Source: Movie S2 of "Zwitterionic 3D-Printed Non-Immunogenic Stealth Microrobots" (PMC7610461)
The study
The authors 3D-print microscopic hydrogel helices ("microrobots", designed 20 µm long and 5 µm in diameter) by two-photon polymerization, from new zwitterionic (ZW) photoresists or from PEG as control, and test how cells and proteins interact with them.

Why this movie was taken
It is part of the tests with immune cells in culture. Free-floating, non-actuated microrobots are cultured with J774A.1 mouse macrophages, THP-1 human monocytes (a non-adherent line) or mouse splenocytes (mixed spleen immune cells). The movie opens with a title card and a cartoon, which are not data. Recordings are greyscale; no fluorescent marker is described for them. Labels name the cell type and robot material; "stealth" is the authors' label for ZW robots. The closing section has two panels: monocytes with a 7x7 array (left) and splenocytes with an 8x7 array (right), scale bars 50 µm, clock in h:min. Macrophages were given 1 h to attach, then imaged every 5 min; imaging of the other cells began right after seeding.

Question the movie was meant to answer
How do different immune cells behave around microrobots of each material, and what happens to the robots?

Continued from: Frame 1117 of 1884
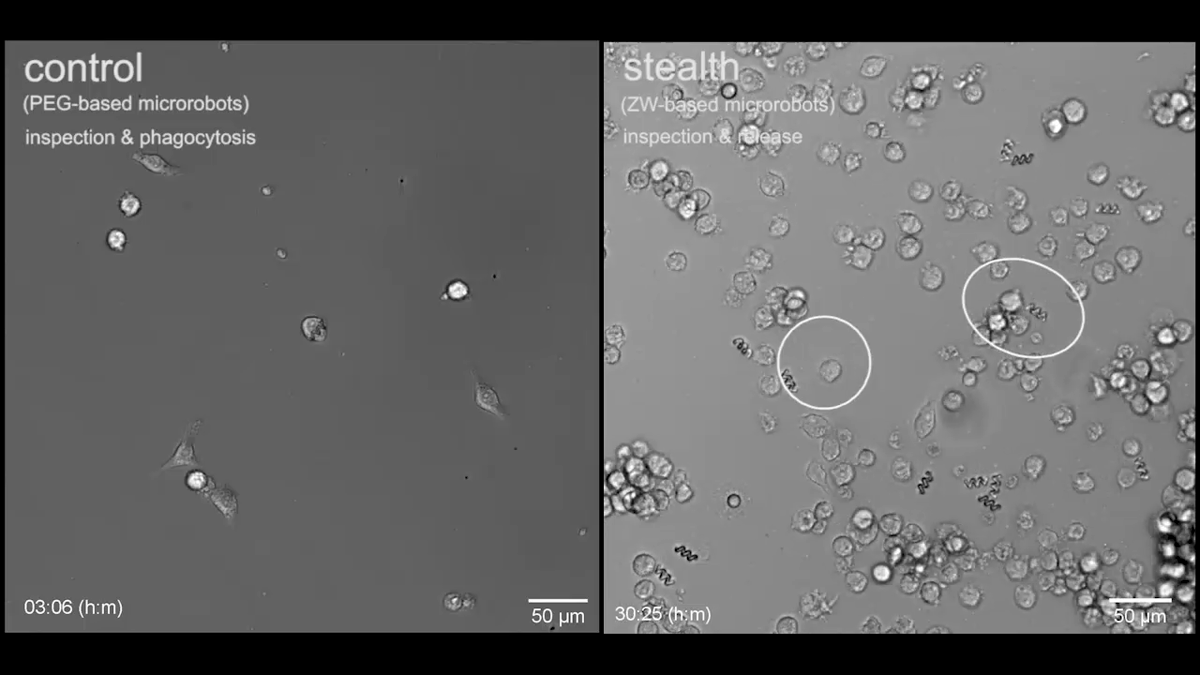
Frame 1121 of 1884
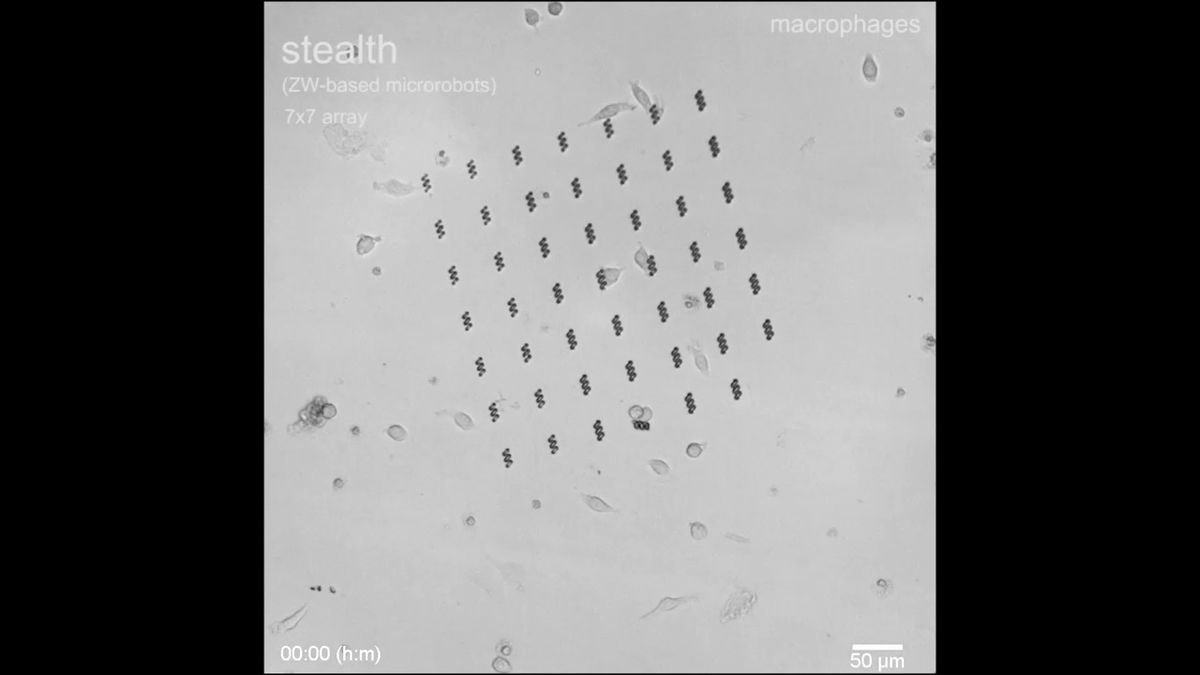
A separate ZW culture now starts at 00:00, so none of the difference from the crowded field is a change over time. Its macrophages are sparse, and after the attachment hour many are already elongated and flattened, probably adhering well and polarizing to crawl. This cell density is closer to that of the PEG recording, so crowding and declining culture health should confound it less.

The 7x7 array works as a force map: helices stand about 50 µm apart in one orientation, so a cell that pulls one reveals itself by breaking the pattern. Several macrophages already touch or overlap robots along one edge and mid-array. One helix lies turned crosswise beside two rounded cells, and one corner position is empty, so cells may have moved robots before recording, though printing or seeding could have done this. Coils remain visible at the contacts, without clear wrapping. If robots still stick to the dish, that anchorage alone could resist uptake.

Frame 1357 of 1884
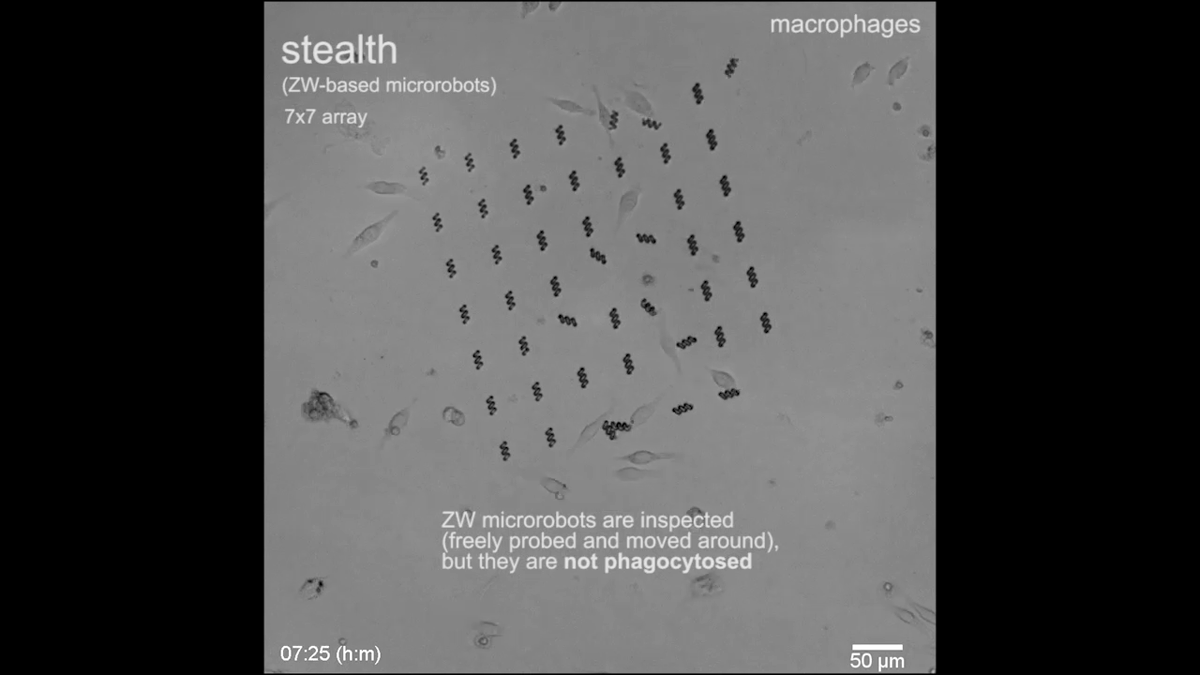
The macrophages move ZW helices from place to place without keeping them. At mid-array an elongating cell has turned one helix by 01:05, several are bunched around 02:25–05:25, and they separate as cells move on. At the array's edge a cell at 04:45 overlaps a helix so that only a compact dark profile shows, yet at 04:55 the full helix is free again. By 07:25 about a dozen are turned or displaced, mostly along the cells' paths, while the others hold the pattern, so cells supply the first force, probably through brief adhesions or plain pushing that never build a cup.

One robot then travels differently. It leaves the mid-array bunch around 06:05 and passes other helices with no cell attached, at roughly 1–3 µm/min, to lie beyond the far corner by 07:25. Once loosened, a robot can evidently drift, so distance travelled is not a pure measure of cell force. All 48 robots are still countable.

The cells are not inert toward foreign matter: away from the array, a macrophage reaches dark debris by 00:25, and by 07:25 all three pieces lie at or inside its outline. Together with sparse, well-spread cells, this makes crowding, ill health or a general failure to grip poor explanations, but there is no matching PEG array.

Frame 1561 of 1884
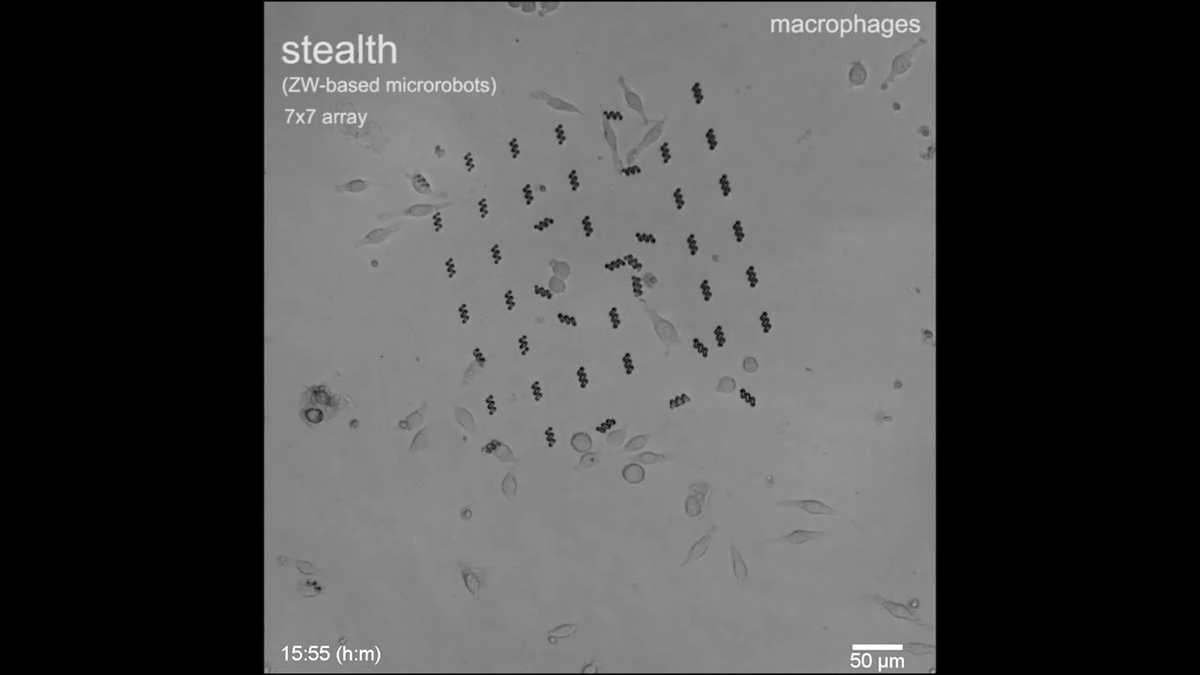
The macrophages divide while handling ZW helices, and near the end one of them may take a helix up. A round cell beside a corner helix splits into two at about 11:15; an edge cell rounds, furrows and splits between 12:55 and 13:35; and a mid-array cell rounds against a helix at 15:15 and is two cells by 15:45. Poor health is therefore an unlikely reason for non-uptake here.

One daughter from the corner division stays beside that helix for hours, spreads along its side at 15:15, and from 15:25 to 15:55 the whole helix lies within the compact cell's outline, dimmer than free robots and about 9 µm from its old place. This resembles the PEG capture, so the caption's "not phagocytosed" cannot be taken as settled for this robot. With only 30 minutes recorded, a helix held above or below the cell, or later release, remains possible. At another corner a cell overlaps a helix only in the last image.

Two robots drift away: the one beyond the far corner leaves the field around 07:55, and a second, let go by an edge macrophage, follows the same route and leaves around 10:55. The other 46 are all found at 15:55, and apart from the two corner robots their coils are exposed, often beside cells that handled them for an hour or more.

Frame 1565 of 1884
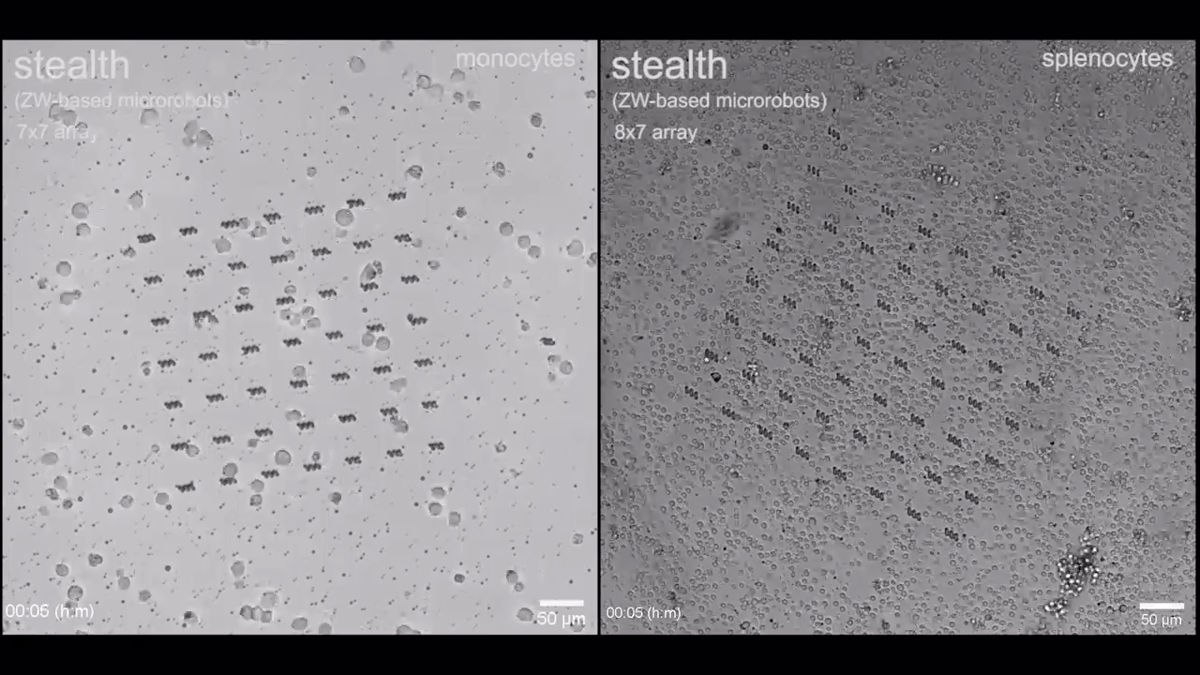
Two new cultures now begin, and at 00:05, just after seeding, their cells have probably only settled rather than sought out the ZW helices. The THP-1 monocytes are scattered, round and nearly as wide as a helix is long, with none of the elongated, crawling shapes of the macrophages. Several rest against or overlap helices, but the coils remain visible, so these are chance contacts so far. The splenocytes are much smaller and form a dense carpet, as expected of a mostly lymphocyte population. Nearly every robot must have neighbours, while any single cell is too small to enclose one easily. Their bright clumps, one large clump lying outside the array, probably reflect incomplete dissociation or early adhesion between cells.

Both arrays are largely ordered, although one helix in the monocyte culture already lies well outside the pattern. Non-adherent cells gain little traction, so undisturbed robots here could reflect weak pulling as much as a stealthy surface, and neither culture has a PEG control.

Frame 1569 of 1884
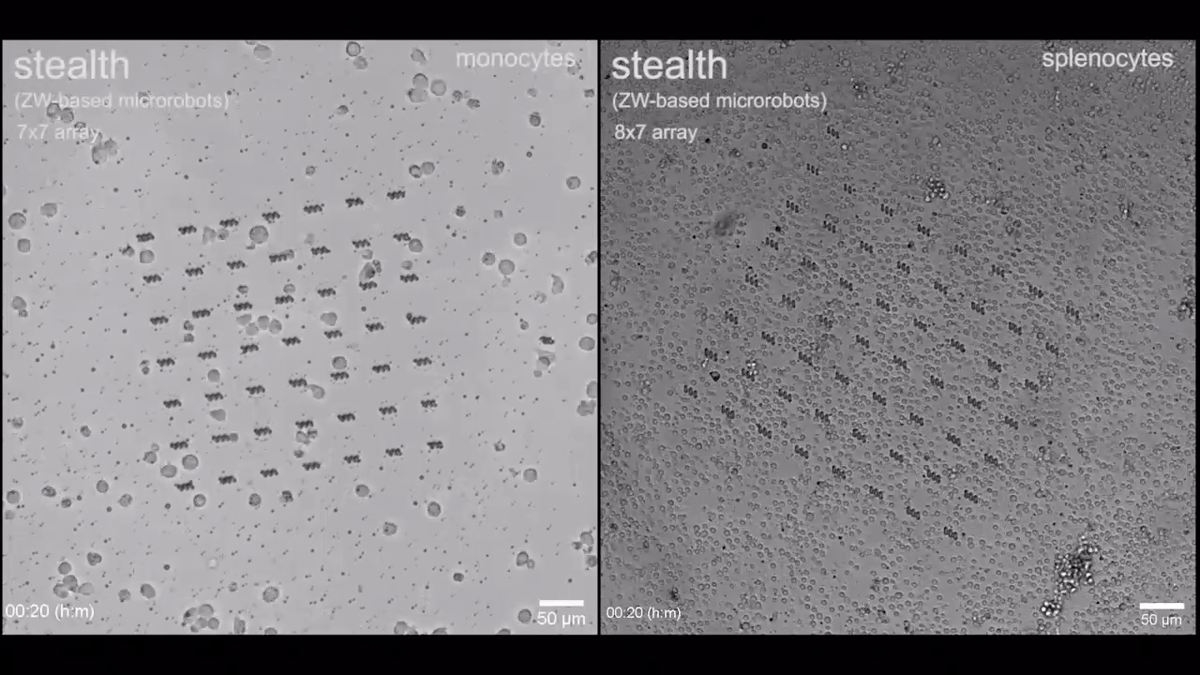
The THP-1 monocytes are still being carried around rather than crawling. Over these 15 minutes they stay round, yet many change places by tens of micrometres. A loose group in mid-array and several large cells appear to shift the same general way, probably rolling in medium currents left from seeding. Their identities are uncertain across such steps, but a shared direction without elongation argues against independent migration. A few cells stay put, including one overlapping a helix, so some may be weakly attached or simply lodged there.

The ZW helices keep their positions and exposed coils as monocytes come and go, and one helix overlapped at 00:05 is now clear. Such contacts therefore need not bind, though the undisturbed array mainly reflects little applied force. The splenocyte carpet and its array also hold; one clump looks rounder and another appears at the edge, by drift or cell–cell adhesion. This is too early to infer evasion, since the sparse macrophage array was also nearly intact at 00:55.

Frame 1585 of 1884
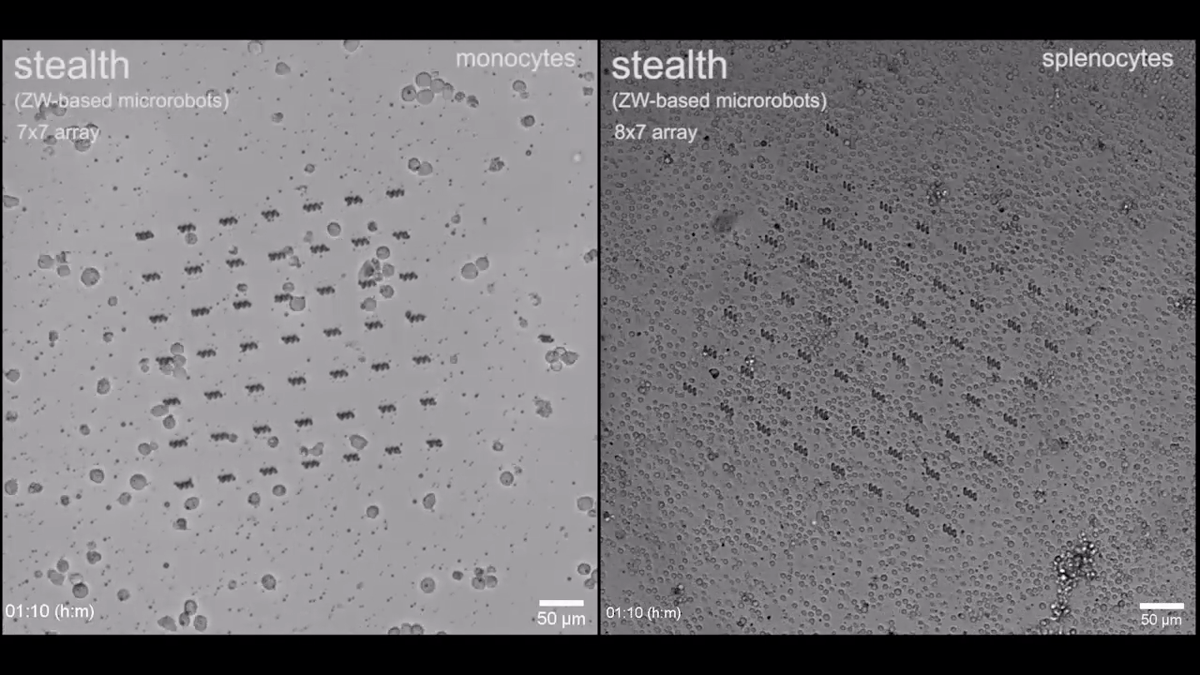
The THP-1 monocytes are losing their drift and settling, still without crawling. The loose mid-array group travels about 40 µm in ten minutes, then more slowly, and by 01:00 comes to rest around a helix at the array's edge, where it stays through 01:10. Round cells beyond the array's lower margin also become nearly stationary after 00:45. Slowing in several places, with no elongation, supports fading seeding currents; weak adhesion could help hold them.

The ZW helix beneath the group keeps its position and visible coils, so the cells have neither pulled it away nor wrapped it. The group probably lodged there, because a 5 µm-thick helix is an obstacle to rolling cells, and mutual adhesion may keep its members together. Other monocytes gather beside the outlying helix and around a dark cell or debris mass inside the array, perhaps for similar reasons.

The splenocyte carpet and its robots remain broadly in place, so close contact with these small cells still generates no visible displacement.

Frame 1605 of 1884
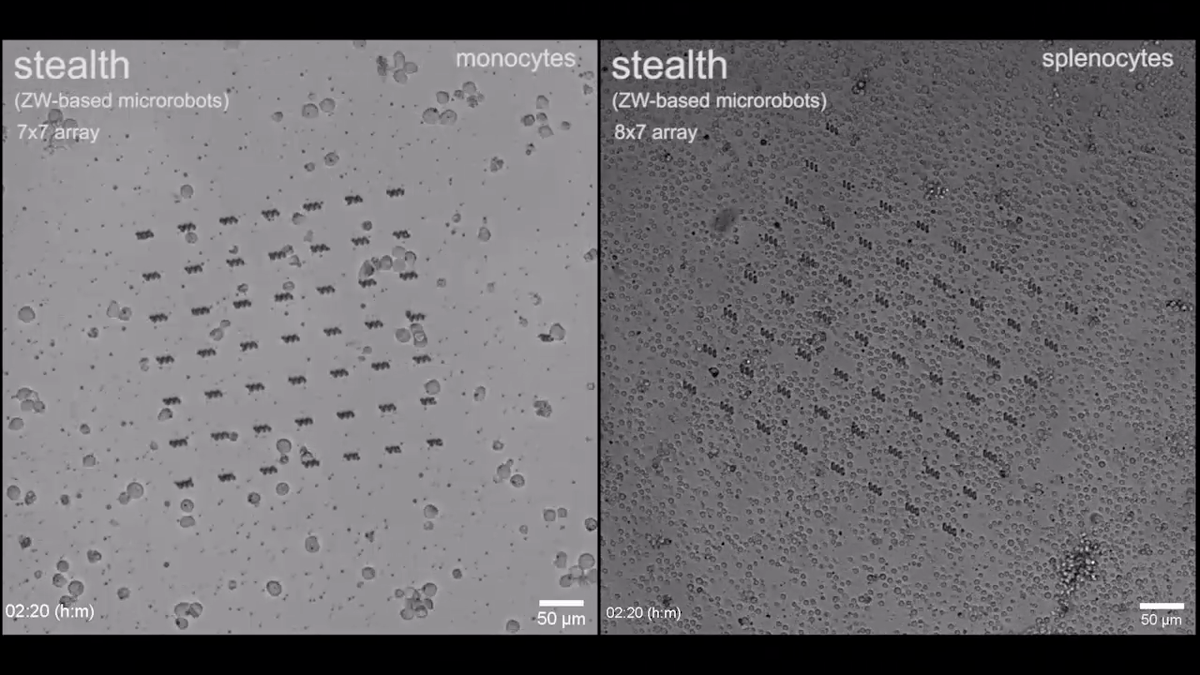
The THP-1 monocytes keep being carried, which corrects my reading that the group at the array's edge had lodged: it leaves its helix by 01:25 and drifts away from the array, and the robot stays in place with all its coils exposed. A four-cell cluster beside the outlying helix also departs, travelling roughly 150 µm between 01:40 and 02:20 to reach the array. Its cells stay round and together, so they probably adhere to one another more firmly than to either dish or robot. The similar direction and speed of about 4 µm/min suggest that flow persists, perhaps from convection, rather than being left from seeding. A ragged cell and the dark mass inside the array barely move, so some material is attached.

These departures show contact without lasting binding to ZW, but rolling cells apply little force and may never probe the surface. The splenocyte carpet still leaves its array in place, although some clumps rearrange or compact.

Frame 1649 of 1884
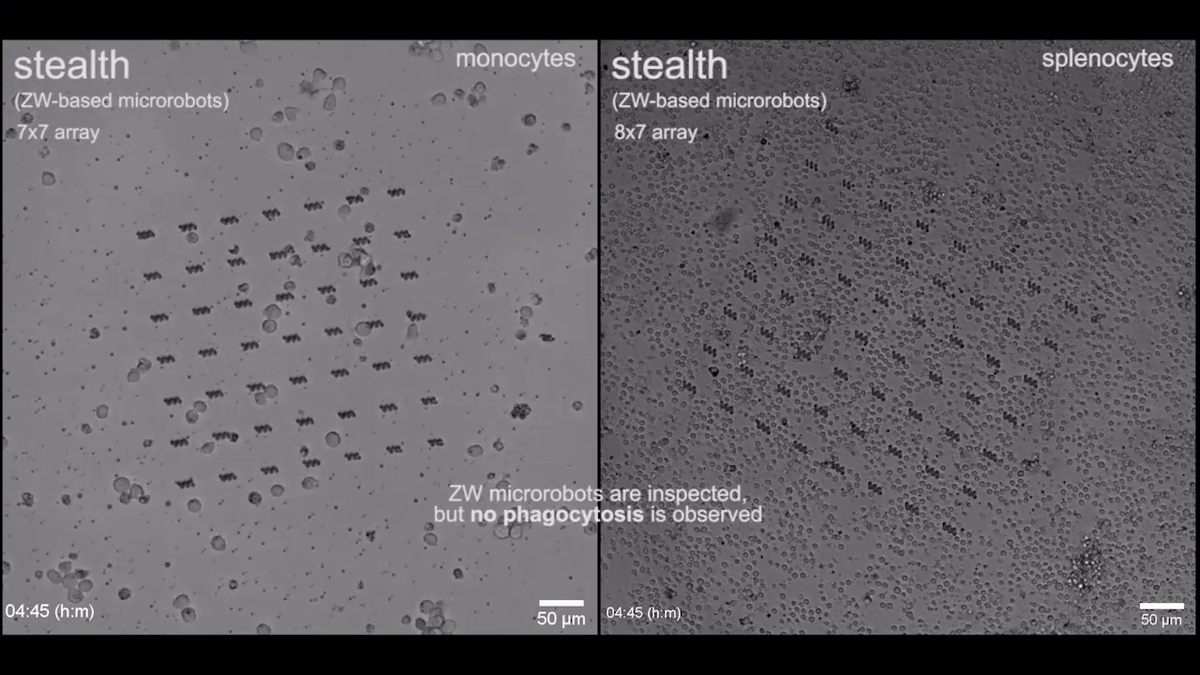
Most THP-1 monocytes keep passing through the ZW array as round cells, but one loose group stops at a helix for about an hour and a half. Around 02:45 four or five cells collect at a helix near a ragged mass inside the array; from 03:00 to 04:05 they cluster on and around it while shifting against one another, and by 04:30 they have moved off it, leaving its coils exposed and its place and angle unchanged. So contact can be prolonged and still end without hauling or wrapping. The cells probably hold one another, with the helix and the fixed mass acting as obstacles, although weak binding to the robot cannot be excluded. Elsewhere contact is brief: one monocyte touches the outlying helix at 02:20, another or the same one lies on its other side at 02:45, and by 03:10 the helix is clear.

A few bodies stay put: the ragged mass remains near its helices, and a dark, lobed mass beyond the array hardly moves after 02:45, probably dying cells or an aggregate.

The splenocyte array is essentially unchanged, although its large clump looks less bright, from loosening or a focus change. The absence of uptake is consistent with stealth, but these cells show little engulfing capacity, and no PEG control tests it.

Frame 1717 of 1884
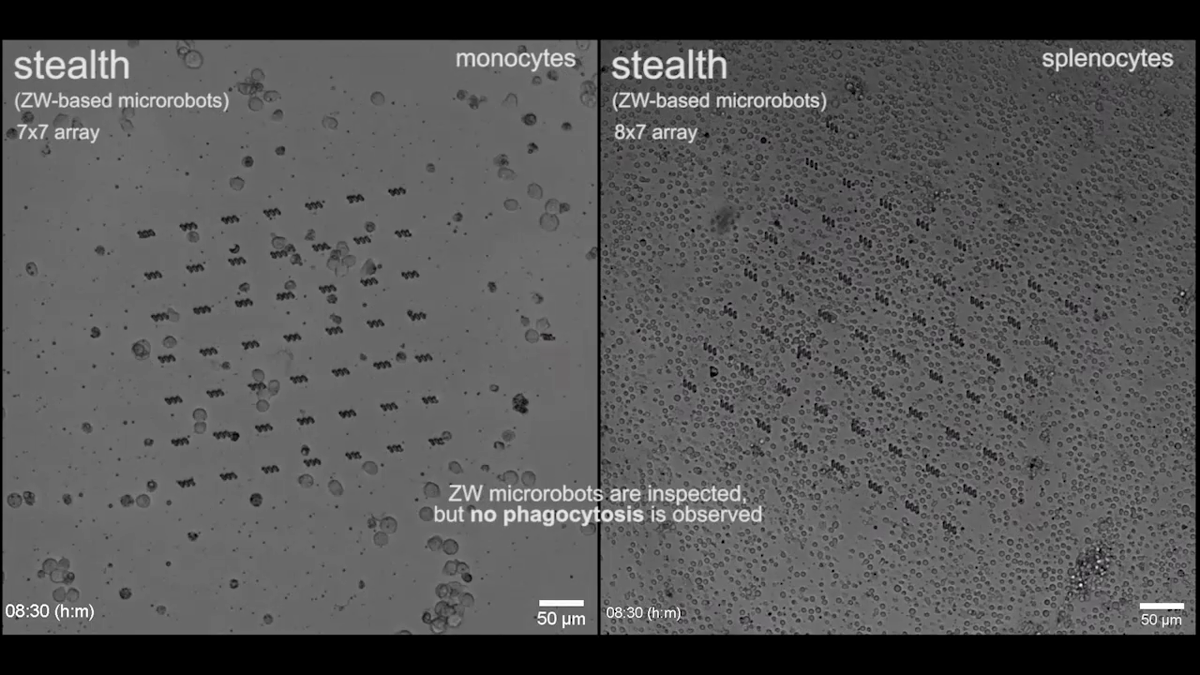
The THP-1 monocytes increasingly hold on to one another, while their contacts with ZW helices still lead nowhere. Beyond the array's lower edge, a loose cluster present by 05:25 shifts only tens of micrometres over the next three hours and by 08:30 forms a chain with a neighbouring group. Its cells stay round, so weak flow probably brought them together and cell–cell adhesion kept them there. THP-1 cells commonly clump in culture, so this need not be a response to the robots.

Monocytes beside the array's far-edge helix leave it clear, and one round cell touches the outlying helix at 08:30, yet both robots keep their places and exposed coils. The selective clumping hints that cells bind each other better than ZW, but without visible probing it says little about a phagocytic decision. The lobed mass remains fixed, so some attachment to the dish is possible.

The splenocytes leave their array essentially unchanged: small clumps disperse or appear, but hours of close contact bring no visible wrapping or hauling.

